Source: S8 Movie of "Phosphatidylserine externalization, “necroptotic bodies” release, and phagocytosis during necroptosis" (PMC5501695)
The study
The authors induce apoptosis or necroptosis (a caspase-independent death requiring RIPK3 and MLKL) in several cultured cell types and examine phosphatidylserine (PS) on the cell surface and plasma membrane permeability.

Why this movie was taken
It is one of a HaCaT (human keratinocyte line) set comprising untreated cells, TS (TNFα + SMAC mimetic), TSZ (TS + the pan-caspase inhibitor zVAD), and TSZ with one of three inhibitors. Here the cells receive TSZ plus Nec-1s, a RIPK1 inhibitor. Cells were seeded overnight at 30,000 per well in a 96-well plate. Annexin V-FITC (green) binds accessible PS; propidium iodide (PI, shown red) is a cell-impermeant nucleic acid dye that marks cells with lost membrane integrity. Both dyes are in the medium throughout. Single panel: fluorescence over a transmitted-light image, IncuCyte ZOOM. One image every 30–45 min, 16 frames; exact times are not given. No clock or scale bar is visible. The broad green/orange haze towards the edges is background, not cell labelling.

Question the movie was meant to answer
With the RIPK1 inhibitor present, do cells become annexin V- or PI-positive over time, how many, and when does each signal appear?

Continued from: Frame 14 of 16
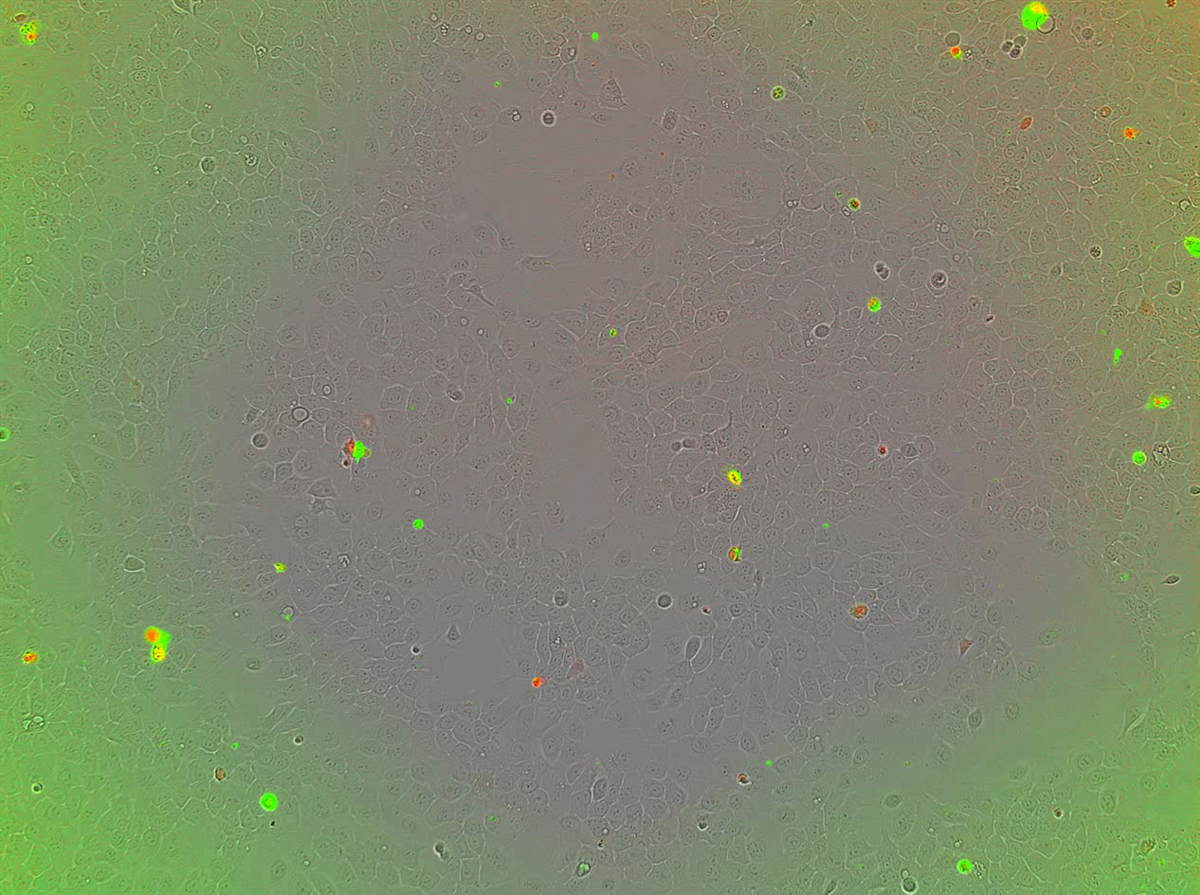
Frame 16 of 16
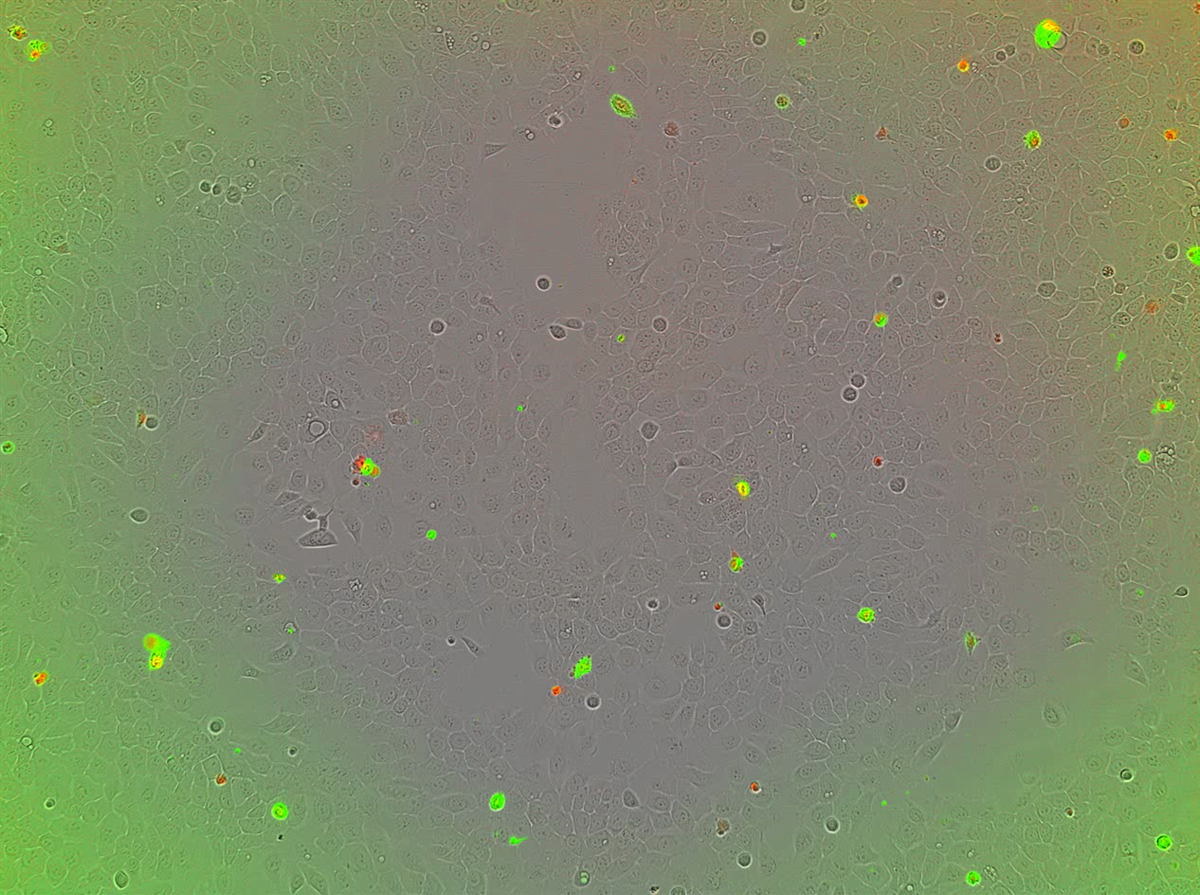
Death continues to rise at the end. About seven keratinocytes become clearly annexin V-positive over two intervals, more than in any earlier stretch, bringing labelled cells or fragments to about 50, though the great majority still hide PS and exclude PI. Most of the new ones repeat the order seen last time. Flat or shrinking cells with faint PI-like signal, including one below centre, one at the upper centre and others toward the right, contract and then bind annexin V strongly. The granular cell right of and below centre, marked earlier by PI, gains an annexin V rim and then becomes annexin V-bright; its PI looks weaker under the bright annexin V but is largely still there, as expected if a damaged cell goes on to expose PS or lets annexin V reach its inner leaflet. Early leakiness therefore remains plausible, with autofluorescence the main alternative.

The dark round cell toward the upper right, weakly PI-like before its annexin V rim, now fills strongly with PI, whereas the lower-left round cell still shows no clear PI.

An unlabelled touching pair right of centre suggests continued division. In companion movies of single fields, untreated cells end with a similar number labelled, while TSZ without inhibitor labels hundreds and breaks up the sheet. The late deaths here are therefore close to background, and Nec-1s appears strongly protective.

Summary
TSZ pushes keratinocytes toward necroptosis. From other work, TNFα with cIAP loss frees RIPK1 to signal death, zVAD blocks caspase-8, and RIPK1 drives RIPK3 and MLKL to permeabilise the membrane; Nec-1s blocks RIPK1 kinase activity. Over about 7–11 h, estimated from the 30–45 min interval (the first two images are nearly identical, so that gap was probably shorter), most of the sheet kept PS hidden, excluded PI, spread into gaps and kept dividing: unlabelled round cells repeatedly became touching pairs that flattened side by side.

About 20 labelled cells or fragments, many only specks, were present at the start. Until frame 10 few were added (about 24), although one keratinocyte exposed PS and then admitted strong PI at least two intervals later. New deaths appeared by frame 12 (5–8 h; about 27 labelled) and accumulated through frame 14 (about 38) and frame 16 (about 50). Some cells became annexin V-positive first; others showed a faint PI-like signal while flat or just contracting, then bound annexin V. No necroptotic wave occurred.

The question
Yes, some cells become annexin V- or PI-positive, but they are a small minority, probably a few percent. Frame 1 shows the low baseline, frames 4 and 8 a nearly unchanged sheet, and frames 12 to 16 scattered, rising death. PS exposure clearly precedes strong PI entry in the cell below and right of centre, where the delay is at least an hour. Other cells stay annexin V-positive without clear PI, and several show faint PI-like signal first.

The same count in the companion movies supports protection: untreated cells go from about 13 to 61 labelled cells or fragments, whereas TSZ without inhibitor goes from about 70 to a peak near 280, with a wave starting at frame 6 and a sheet that breaks up. These are single fields with different baselines, so exact rates remain uncertain, as do drift, debris, haze and unstated intervals. How long protection lasts needs longer recording.

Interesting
First, a faint PI-like signal precedes annexin V binding in several cells, at the right edge by frame 8 and more often in frames 11–16. It could mean early leakiness or autofluorescence of condensing cells. It strengthens as these cells contract, and in the cell right of and below centre it largely persists beneath bright annexin V, which favours real PI but does not prove it. I am fairly sure of the order and unsure of the cause. Separate raw channels, a no-PI control and a second impermeant dye would test it.

Second, an annexin V-positive cell near the right edge shows no clear PI from frame 3 to frame 16, about 6.5–10 h. It may be repairing its membrane, stalled in dying, or an anucleate body. I am fairly sure of the persistence. A live nuclear label and ESCRT-III depletion would separate these.

Third, death rises late despite Nec-1s, but it also rises in untreated cells, so culture or imaging stress is the simplest explanation; residual caspase activity, RIPK1-independent death or fading inhibition could add to it. The rise is real, its cause untested. Replicate wells, RIPK3 or MLKL loss, and caspase and phospho-MLKL readouts would separate these.

